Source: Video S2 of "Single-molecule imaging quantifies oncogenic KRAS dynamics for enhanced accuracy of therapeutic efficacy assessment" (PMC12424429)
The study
The authors track single molecules of wild-type KRAS, cancer-associated KRAS mutants and signalling partners at the plasma membrane of living human colorectal cancer cells, before and after EGF stimulation and with or without targeted drugs. KRAS is a small GTPase anchored by a lipid to the inner leaflet of the plasma membrane.

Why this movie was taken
It is the example recording for one oncogenic mutant, KRAS G13D, in SW48 colon cancer cells. Cells were serum-starved for 1 h and then given EGF (10 nM); the mutants were imaged between 2 and 5 min afterwards, but the exact time of this recording is not stated. KRAS G13D carries the fluorescent tag tdStayGold and is expressed sparsely so that individual spots can be followed. Imaging is by TIRF microscopy of the basal membrane facing the coverslip, at 37°C and video rate (33 ms per frame). Single greyscale panel, after a title card; replayed in real time. No clock is printed. Scale bar 5 µm.

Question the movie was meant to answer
How do individual KRAS G13D molecules move in the plasma membrane after EGF stimulation?

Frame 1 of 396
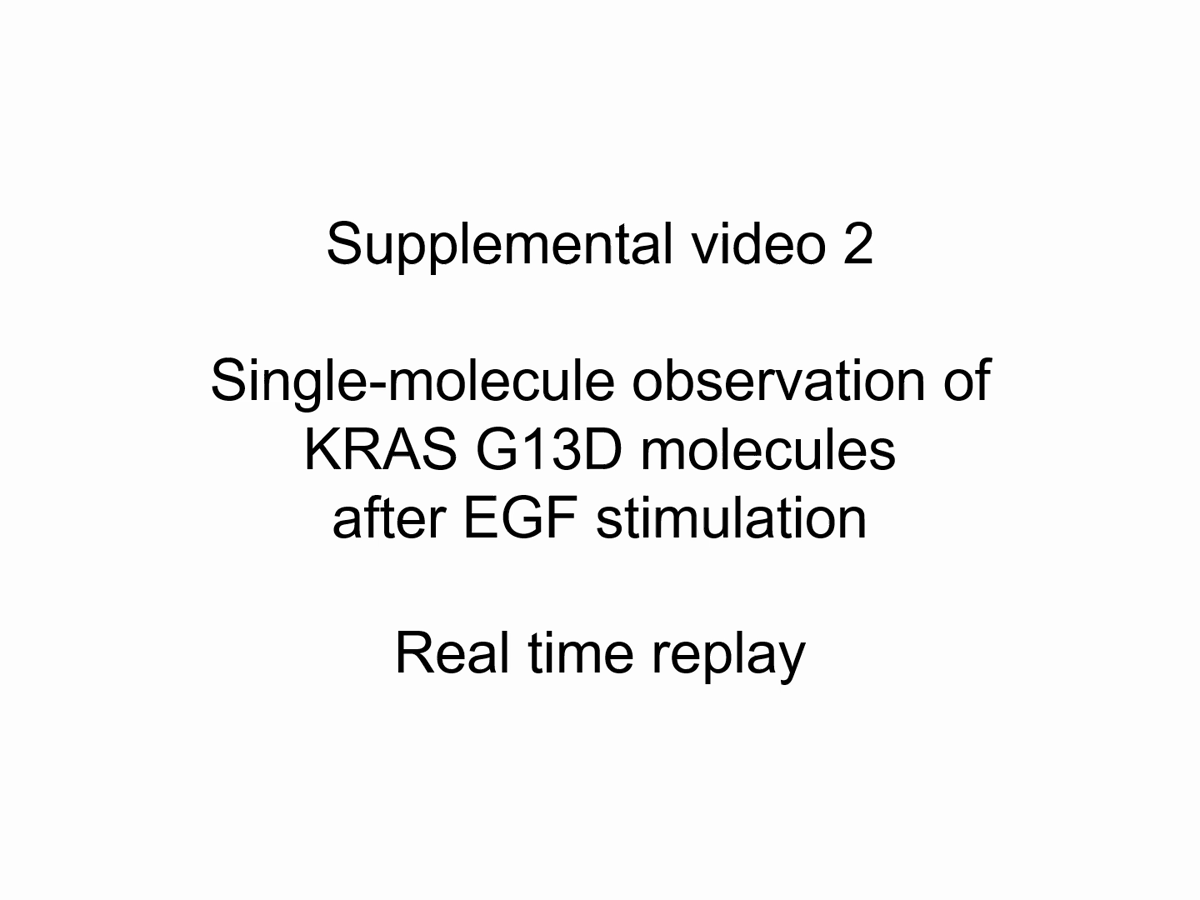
KRAS works as a membrane-bound switch: a lipid anchor, helped in the major splice form by a cluster of positive charges, holds it on the inner leaflet, where it diffuses laterally. In normal signalling, EGF activates its receptor, which recruits GRB2 and the exchange factor SOS. SOS loads KRAS with GTP, active KRAS engages effectors such as RAF, and GTPase-activating proteins such as neurofibromin return it to the GDP state. Biochemical work shows that G13D weakens this shut-off and also speeds spontaneous nucleotide exchange, so much of the mutant is expected to be GTP-bound even without growth factor.

The experiment asks how that mutant moves in SW48 cells after EGF. Free molecules should diffuse quickly, whereas molecules held in signalling complexes, nanoclusters or membrane compartments should slow or pause. Each tdStayGold spot reports the position of tagged KRAS near the basal membrane, but not which nucleotide it carries.

This opening frame is only the title card, so no cell or molecule is visible yet. It establishes that the recording was made after EGF, so the receptors have probably already been engaged for minutes; without a pre-stimulus sequence, this movie alone cannot show what EGF changed.

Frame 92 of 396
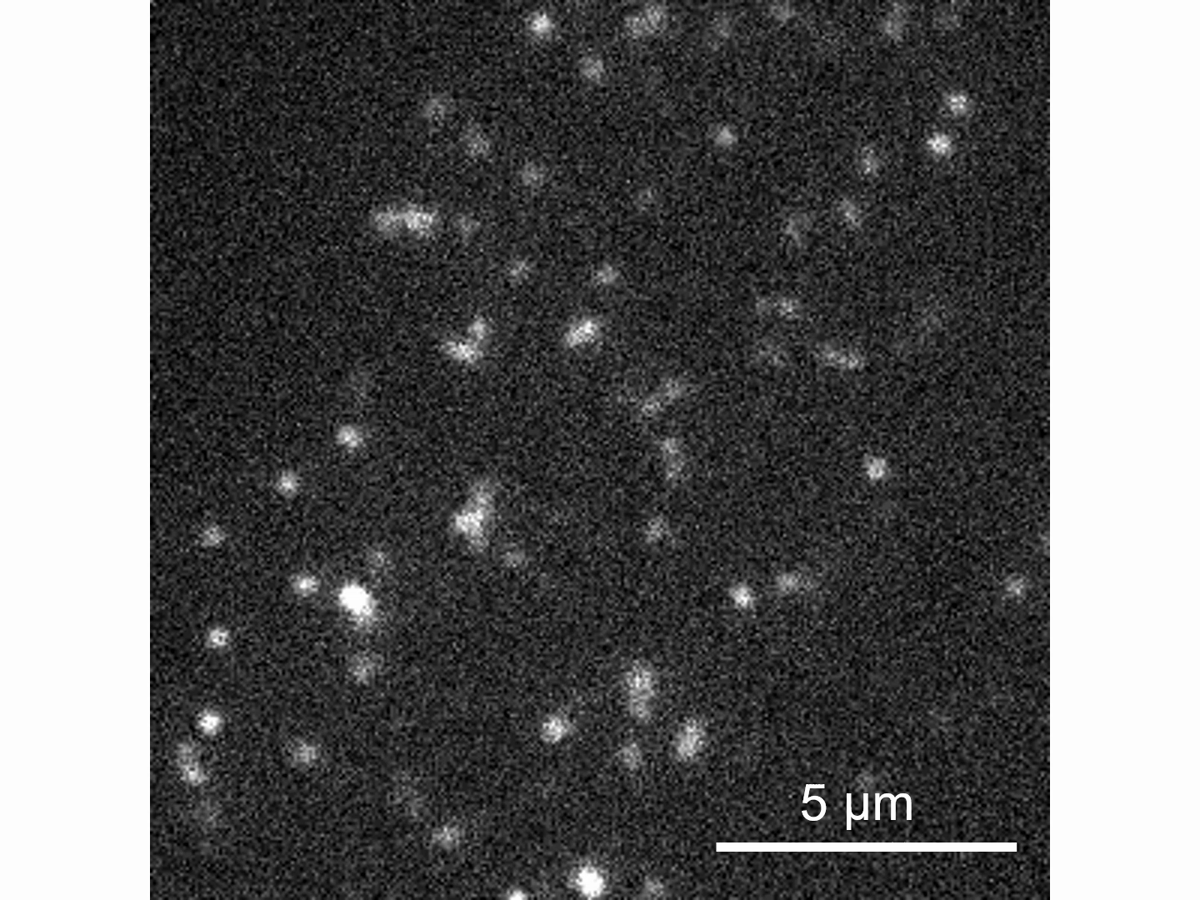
The basal membrane of an SW48 cell now comes into view, carrying roughly 50 resolvable KRAS G13D spots scattered over about 15 × 15 µm. The tagged molecules are sparse enough that most can be told apart, but any untagged KRAS in the cell stays unseen.

The molecules probably differ in mobility. Some form compact, round spots, as expected if they barely moved during the 33 ms exposure, while others are faint or smeared over up to about 1 µm. A lipid-anchored protein diffusing at about 1 µm²/s would cover some 0.4 µm in that time, so free diffusion could produce much of this blur, although neighbouring molecules may overlap in the longest shapes. The slower ones might be held by effectors, nanoclusters or membrane compartments.

The few brightest spots could be several KRAS molecules together, or chance overlap; the tandem tag's two fluorophores also make brightness an imperfect count. With only one image of the cell so far, actual movement and binding remain untested.

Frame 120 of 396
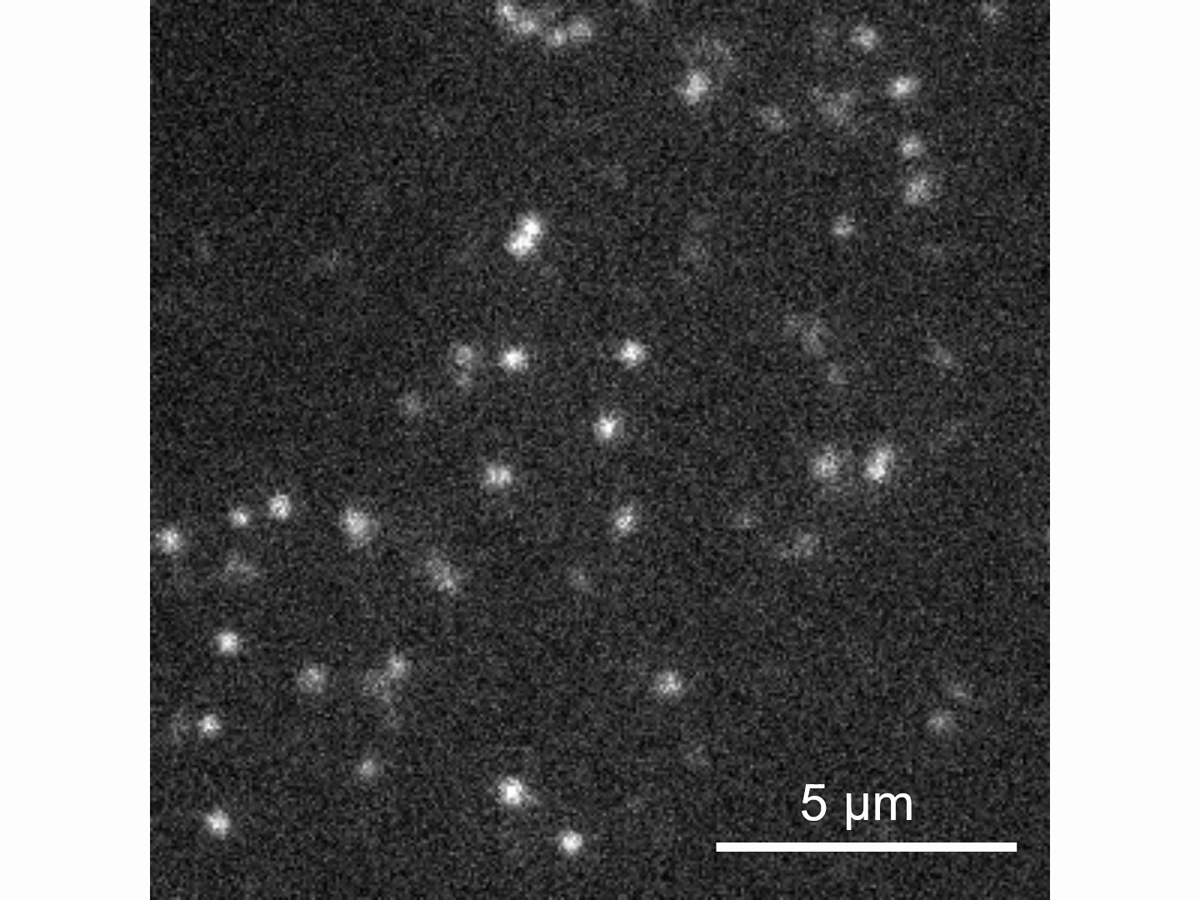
Most KRAS G13D molecules are moving through the inner leaflet, while a sizeable minority stay nearly in place, which supports the mixed mobility suspected earlier. Among molecules that can be followed for 0.1 s, the mobile ones diffuse at about 0.6 µm²/s and roughly a quarter to a third barely move; the fastest, most blurred ones are undercounted. In roughly 0.9 s nearly the whole pattern reshuffles, as free diffusion of about 1.5 µm over that time predicts, although some molecules may also have left the membrane or gone dark.

Three compact spots, two near the left edge and one right of centre, stay within about 0.2 µm throughout, an effective diffusion coefficient near or below 0.01 µm²/s. A lipid anchor alone would not usually slow KRAS this much, so probably an effector complex, nanocluster or small membrane compartment holds them; tag stuck to the glass is another possibility.

Molecules also gather briefly. The brightest early group, lower left of centre, disperses within about 0.4 s, and toward the upper right several molecules crowd into about 1 µm for roughly 0.5 s, then spread out. Such loose, short-lived gatherings favour chance encounters over stable clusters.

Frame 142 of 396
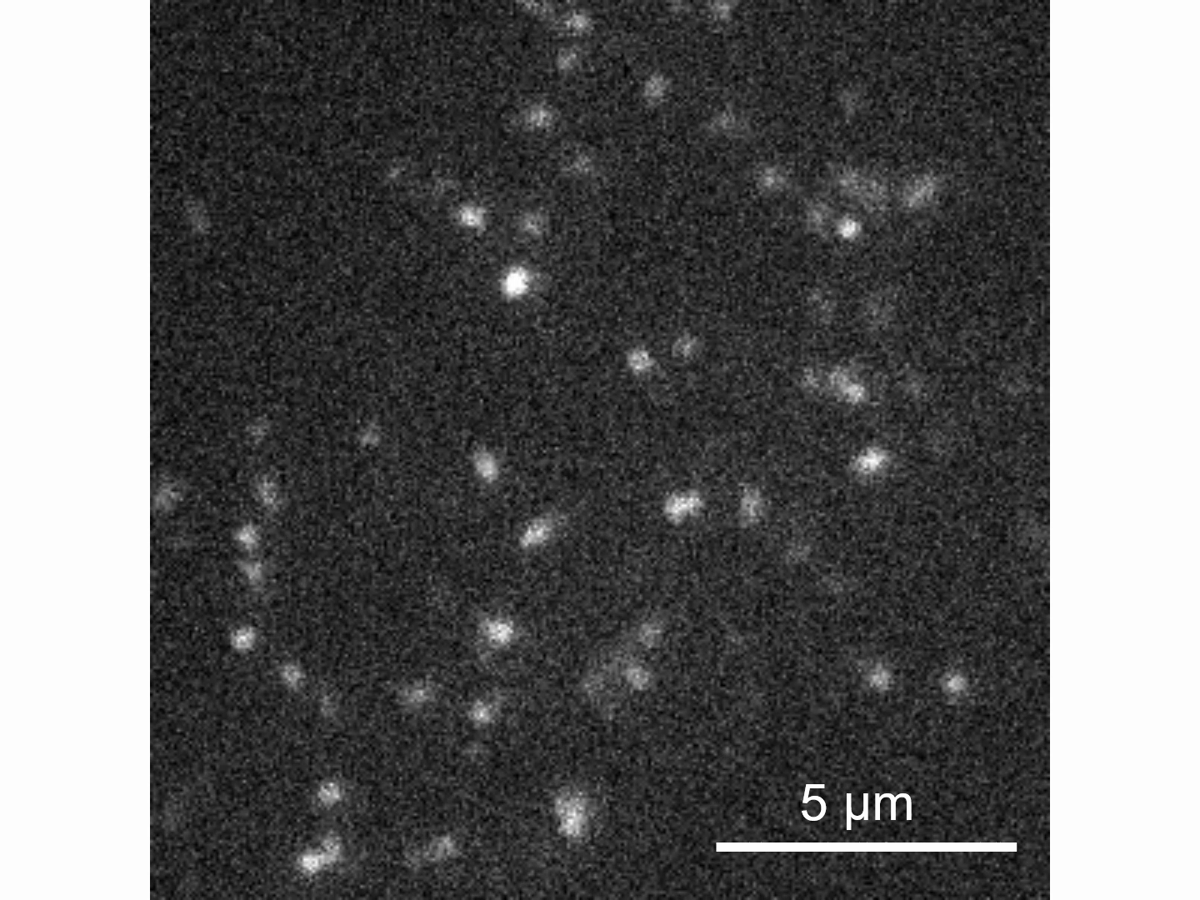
KRAS G13D now shows a brief arrest within its otherwise fast diffusion, with its arrival and release both visible. Near the middle of the membrane, a molecule arrives, stops within about 0.05 µm for roughly 0.4 s, then steps away and is about 0.35 µm off by the current frame, so this hold ended by release rather than bleaching. An arrest this short fits transient binding to effectors or signalling complexes, or brief trapping in a membrane compartment; sticking to glass is less likely here. The spot is brighter while stopped and dimmer once moving, because stopping concentrates a molecule's light, so brightness need not mean clustering.

Longer holds persist too. After roughly 1.6 s, a spot near the left edge has crept about 0.4 µm and one right of centre has stayed within about 0.3 µm, so their anchoring sites may themselves move slowly. Most other molecules again reshuffle over 0.7 s. KRAS G13D, whatever its GTP loading, is therefore not permanently immobilised.

In the nearly empty upper-left margin, one faint molecule slips about 1.5 µm inward along the left edge and starts back within about 0.6 s. Some membrane must lie there, perhaps a thin protrusion or a part lifted from the glass.

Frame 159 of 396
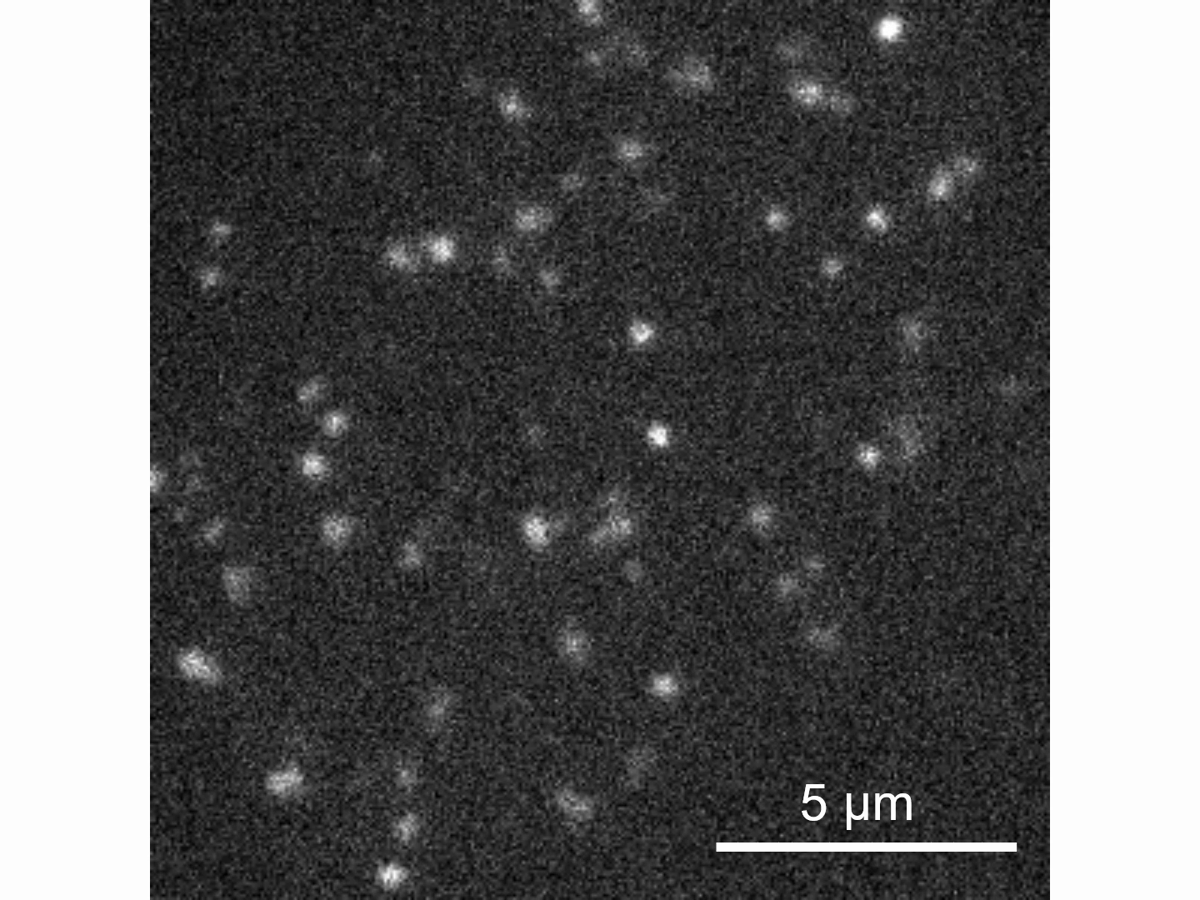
KRAS G13D holds at the membrane can end after a second or more, while at least one persists. The spot right of centre has now kept its place within about 0.3 µm for roughly 2.2 s, but the hold near the left edge, after about 2 s, is over, with its site empty by the current frame. Unbinding, leaving the membrane or going dark would look the same.

A third behaviour seems to lie between arrest and free diffusion. Above the centre, a bright spot stands still for about 0.1 s; then three spots crowd within about 0.5 µm of it, and as they part one remains, wandering within about 0.5 µm. If it is one molecule, it is slower than free diffusion, but the crowding leaves its identity uncertain. Brief binding alternating with diffusion, or weak confinement by the cortex or lipid environment, could produce this.

Just below it, another molecule arrives and stays within 0.05 µm for the last 0.1 s, probably a new arrest. A further hold, up and to the left of centre, has already lasted about 0.3 s. Spot number stays similar across this half second.

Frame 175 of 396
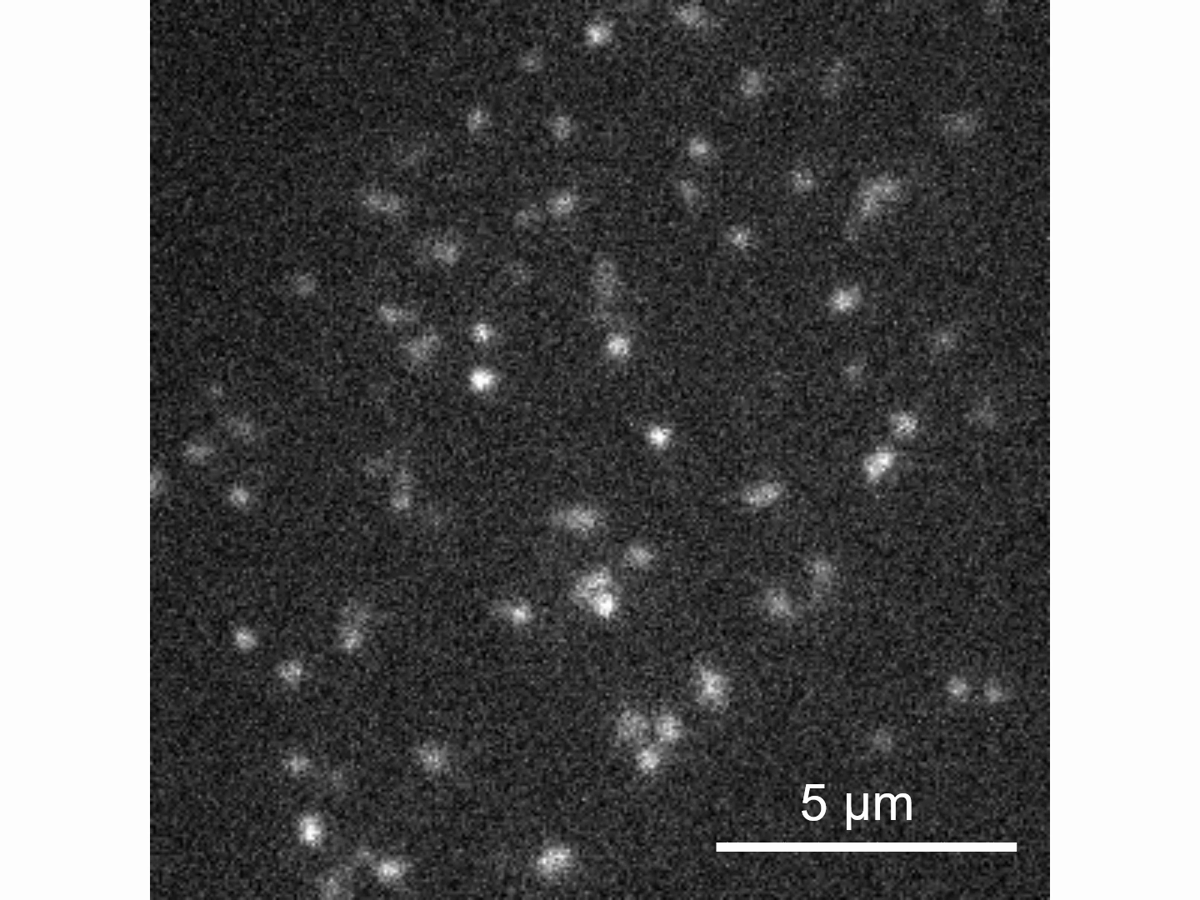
The possible new arrest in the previous note proves to be real: this KRAS G13D molecule has now kept its place near the centre, within about 0.05 µm, for at least 0.6 s while its neighbours reshuffled around it. The hold up and to the left of centre also lasts through the interval, now for about 0.9 s. Effector or scaffold complexes could hold molecules this firmly, though a tag stuck to the glass could too. The longer hold right of centre persists, but its spot shifts by about 0.4 µm partway through, suggesting a looser tether or swaps with passing molecules.

At the other extreme, a very bright, compact molecule toward the lower right is seen for less than about 0.2 s, consistent with a brief stop.

Despite this traffic, the upper-left corner is again empty after its one brief visitor. Fast molecules should reach it readily if it were ordinary membrane close to the glass, so it probably lies beyond the main cell edge or where membrane lifts out of the TIRF field. Close groups form and separate rapidly, favouring chance encounters over stable clusters.

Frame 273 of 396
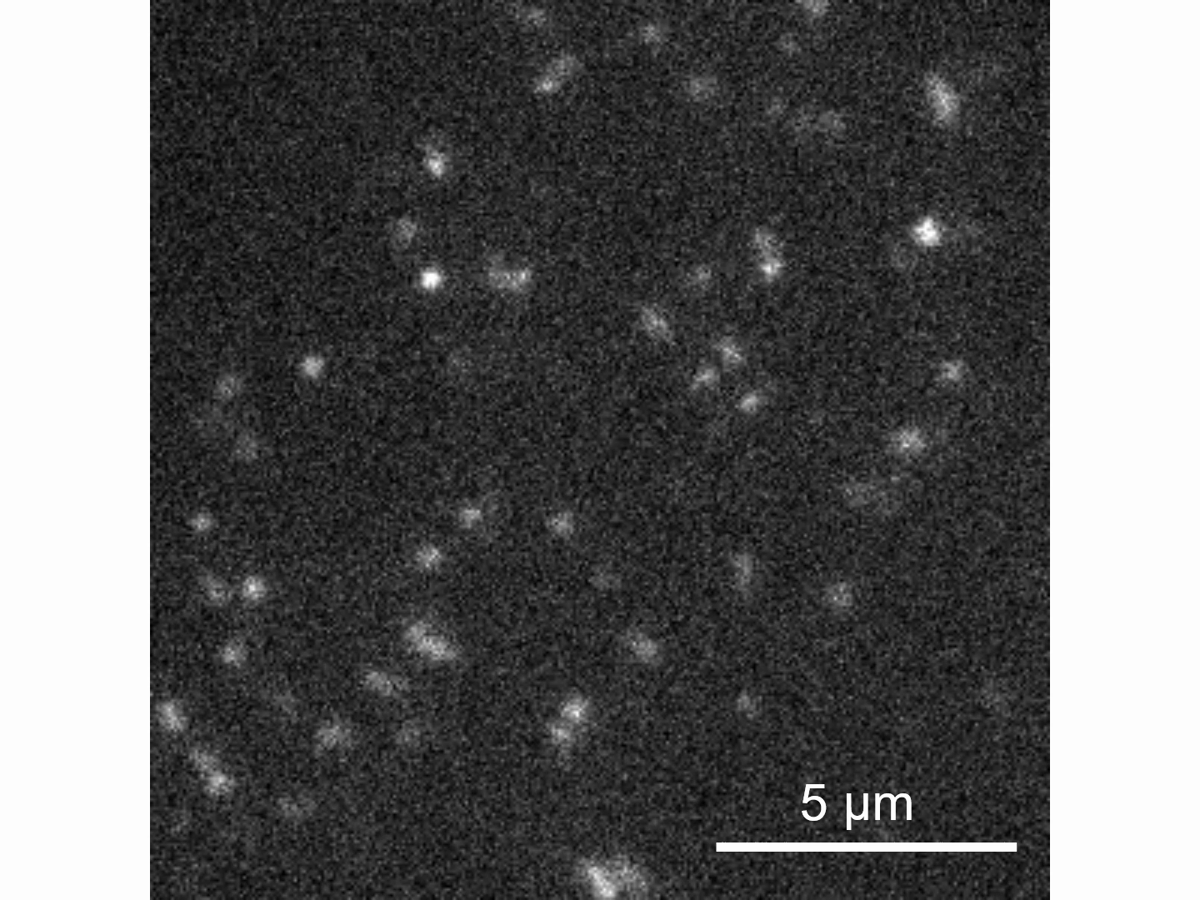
KRAS G13D keeps the same mix of behaviours 3.2 s later: mostly fast diffusion, punctuated by slower episodes. The firm arrest near the centre ended first, after about 0.7 s in all: the molecule moved off by roughly 0.3 µm within the first 0.1 s of this interval and was soon lost from view, so this was a release rather than bleaching in place.

The site right of centre loosens and then empties. For about the first second a molecule is often within about 0.5 µm of it, jumping about and varying in brightness, as if a tethered molecule or its successors were weakly confined there. From about 1.1 s onward the site is visited little more than its surroundings, so what held KRAS there has probably gone or let go.

New holds of roughly half a second appear at scattered places, and a faint spot near the centre has stayed within about 0.1 µm for the last 0.5 s. Holding sites therefore turn over rather than belonging to one patch of membrane.

The visible number falls from about 50 to about 40. Bleaching, loss from the membrane or fluctuation could each contribute. The upper-left corner remains empty.

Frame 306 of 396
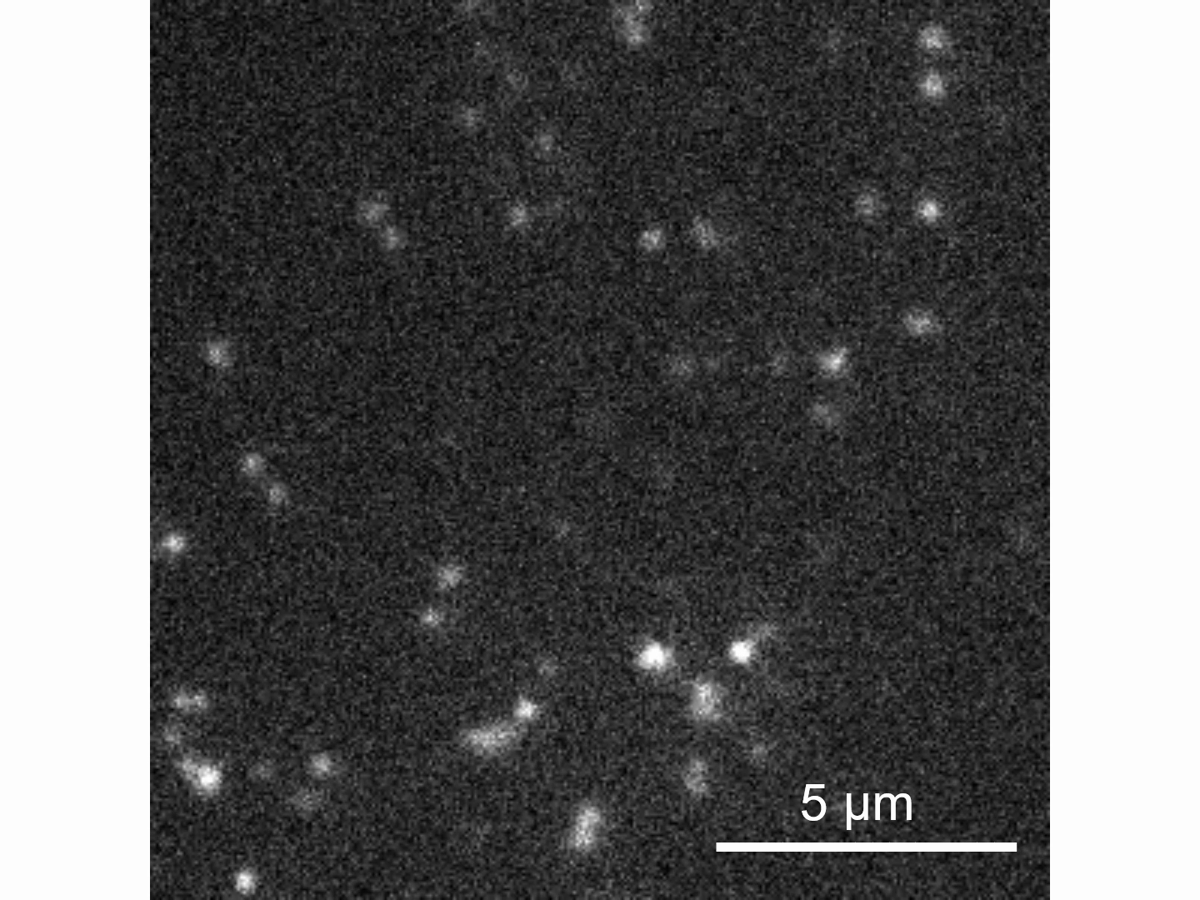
KRAS G13D still mostly diffuses freely, reshuffling over this 1.1 s, but several molecules stay put. Toward the lower left, one appears about 0.1 s after the previous view, stays within about 0.2 µm for roughly 0.9 s, then is gone. This is another finite hold, as expected for an effector complex or small membrane compartment, though replacement by another molecule at the same place cannot be excluded.

Near the centre, the faint spot stays within about 0.15 µm for the whole interval while others pass. Its brightness roughly halves about 0.1 s into the interval and stays low, as expected if one of its tag's two fluorophores bleached. Its faintness and fixed position make tag stuck to the glass as plausible as a signalling complex, but it appeared during the recording, so it is not old debris.

Two more holds begin late: one near the left edge, above the middle, for the last 0.4 s, and one above the centre, for the last 0.2 s.

The membrane just left of centre is sparsely visited, possibly by chance. The visible count averages about 35, against 40 before; this is small beside frame-to-frame fluctuation, but continues the earlier fall, so gradual bleaching is possible.

